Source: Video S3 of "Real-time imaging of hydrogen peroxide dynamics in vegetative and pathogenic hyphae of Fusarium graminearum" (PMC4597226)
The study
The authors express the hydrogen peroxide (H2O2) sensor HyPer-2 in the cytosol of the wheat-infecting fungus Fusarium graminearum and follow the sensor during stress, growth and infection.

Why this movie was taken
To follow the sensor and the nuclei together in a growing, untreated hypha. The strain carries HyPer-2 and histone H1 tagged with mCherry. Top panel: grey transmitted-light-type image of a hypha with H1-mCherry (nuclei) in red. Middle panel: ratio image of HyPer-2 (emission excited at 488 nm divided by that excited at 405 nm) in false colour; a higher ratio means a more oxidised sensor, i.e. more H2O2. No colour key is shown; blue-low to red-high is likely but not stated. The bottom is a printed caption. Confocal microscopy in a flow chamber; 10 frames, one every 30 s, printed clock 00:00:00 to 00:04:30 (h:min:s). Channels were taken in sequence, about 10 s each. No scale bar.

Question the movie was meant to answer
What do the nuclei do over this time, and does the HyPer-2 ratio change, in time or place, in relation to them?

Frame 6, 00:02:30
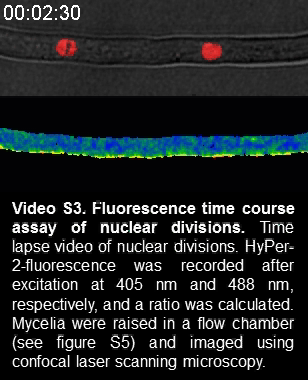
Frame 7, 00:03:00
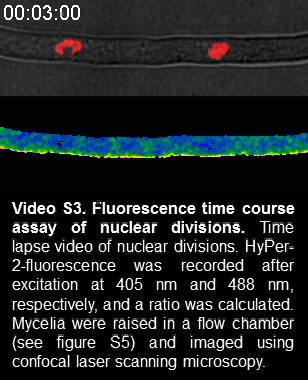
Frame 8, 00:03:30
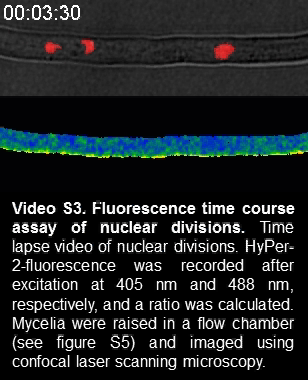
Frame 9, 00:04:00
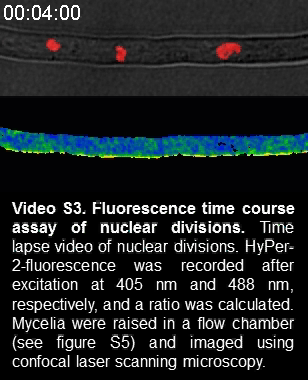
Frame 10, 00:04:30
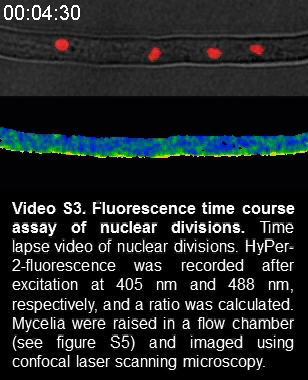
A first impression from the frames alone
Strongly one-sided anaphase: the tip-facing daughter races ahead and drags the midpoint of the pair with it. Seen: after 03:30 the leading daughter advances by slightly more than one hyphal width in each of two 30 s intervals. Its sister stays almost still, then moves by only about a quarter to a third of a width. The midpoint of the pair, nearly stationary from 03:00 to 03:30, then moves two to three times faster than the single nucleus did before division. Known: symmetric spindle elongation in moving cytoplasm should leave the midpoint drifting with the flow, and astral microtubules and dynein can pull spindle poles in filamentous fungi. Inferred: a net tipward force acts on the leading pole, perhaps because more astral microtubules or cortical motors engage ahead of it. This could be how the hypha spreads nuclei into new tip cytoplasm. The second pair is caught only once after separation, with its leading set moving forward further than its trailing set moved back, so a general rule is untested.

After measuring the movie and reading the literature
Both sister nuclei run tipward after dividing
In one growing Fusarium thread, both sister nuclei in each of the two pairs that could be followed ran toward the tip several times faster after dividing than before, so the one-sided split seen here is the opening of a shared run; what drives it was not tested.

The reader's measurements hold. In Video S3 the tip-facing chromatin set of the first nucleus advances 31.8 and 33.9 px in the two intervals after 03:30, about 1.2 hyphal widths each; its sister moves 1.6 and then 9.1 px. The midpoint goes from 1.6 px to 16.7 and 21.5 px per interval, against 7.6 px before division. The walls are fixed to 0.2 px.

What is missing comes first. There is no second hypha with labelled nuclei, no microtubule or motor marker, and my attempt to track the cytoplasm beside the running nuclei failed, although the same method finds clear motion near the tip. The cause is untested.

S3 stops too early to be read alone. It is a crop of Video S2, frames 57-66: 24 of 24 nuclear positions agree with a residual of 0.46 px. S2 is therefore no replicate, but it shows the tip on the right and runs four frames longer.

Those frames change the story. The sister that seemed held back jumps 51 px, then moves 22-44 px per frame, while the leader makes 29, 14, 37 and 24. The pair closes from 92 to 53 px. In the second pair the first interval is only mildly lopsided; then both sisters run, with midpoint steps of 23-33 px, closing from 54 to 41 px. So 2 of 2 followed pairs show a shared tipward run. Of 26 steps by five nuclei after separation, 24 clearly exceed tip growth; the two exceptions are the lagging sister's first steps. A force on the leading pole alone does not account for this. Strong one-sidedness itself is not consistent: it is clear in pair A and in one interval of pair C, weak in pair B.

Active transport or flow? Nuclei ahead that had not separated moved 4-8 px while those behind ran about 30, and the front two were almost still. That favours transport. But nuclei here slow to 2-4 px just before they divide, so these comparators may be anchored, and flow past them stays possible at about one in four.

The paper reports only that divisions do not change the H2O2 signal; Figure S8 prints these frames without measuring motion. Pulling on fungal anaphase poles is established, and one-sided sister migration is described in Candida hyphae. Older work on Fusarium relatives is recalled but was not found. I call it a new case of a known kind, from one hypha.

The clocks (25 and 30 s) and scale bars of S2/S7 and S3/S8 disagree, so absolute speeds should not be quoted.

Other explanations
(a) Reader's form, extra astral microtubules or motors at the leading pole only: about 15%. For: leader carries nearly all motion in S3 frames 8-10. Against: trailing sister later runs as fast (+51, +24, +44, +22); pair B moves both sisters forward. Could hold for the first minute only.
(b) Burst of bulk cytoplasmic flow past anchored mitotic nuclei: about 25%. For: three sets of nuclei run at similar rates; nuclei slow before dividing as if anchored. Against: tip growth unchanged, front nuclei still. Texture correlation: weak 4-6 px drift in the rear before mitosis (0.09), clear 9 px at the front (0.47, positive control), nothing interpretable around the runners.
(c) Release of a held or braked nucleus after mitosis, with the trailing set held longest: about 15%, can combine with the best reading or (b). For: pause then jump. Against: speeds exceed the earlier drift for several frames, so release alone is not enough.
(d) Artefact (drift, uneven frames, identity swap): under 5%. Walls fixed, tip advance even.
(e) Chance asymmetry of one spindle: under 10%; the run recurs in a second pair, though the strong one-sidedness does not.

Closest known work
Nearest opened: PMC5192431, Anaphase B review: laser work in filamentous fungi shows astral pulling on anaphase poles, cortical dynein in Ustilago. Same: outside forces on fungal poles. Differs: passages read concern pole separation, not a tipward run of both sisters.
PMC4767323, Candida albicans hyphae (opened): the distal sister migrates into the daughter compartment, the proximal stays. Same: tip-facing sister moves. Differs: here both sisters move on, in a multinucleate thread.
PMC4492595, Src1 in Aspergillus nidulans (opened): H1-tagged mitosis and nucleokinesis; no tipward run in passages read.
Abstract only: PMC6115875 Magnaporthe mitotic migration through pegs; PMC6775453 Phytophthora passive versus active nuclear movement, not tied to mitosis; PMC6095493 H1 exchange in A. nidulans.
Recalled, not found, leads only: Aist and co-workers on astral pulling and post-mitotic nuclear migration in Nectria/Fusarium.
What is left as new: the tracked course in F. graminearum, two pairs in one hypha: one sister lags, then both run and the pair closes up.

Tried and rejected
Texture cross-correlation for flow in S3: peaks near 0.1; 2 and -2 px in frames 8-10, which if taken at face value means slow cytoplasm, but too weak to use. In S2 after straightening: works at the front, uninterpretable elsewhere during the run. Template match of S3 in S2 locked on the static wall and gave wrong frames; texture matrix weak; centroid fit settled it. Absolute speeds rejected: clocks and bars disagree. S2 as independent replicate rejected: same recording. Slow undivided nuclei as proof against flow rejected: they may be in mitosis.

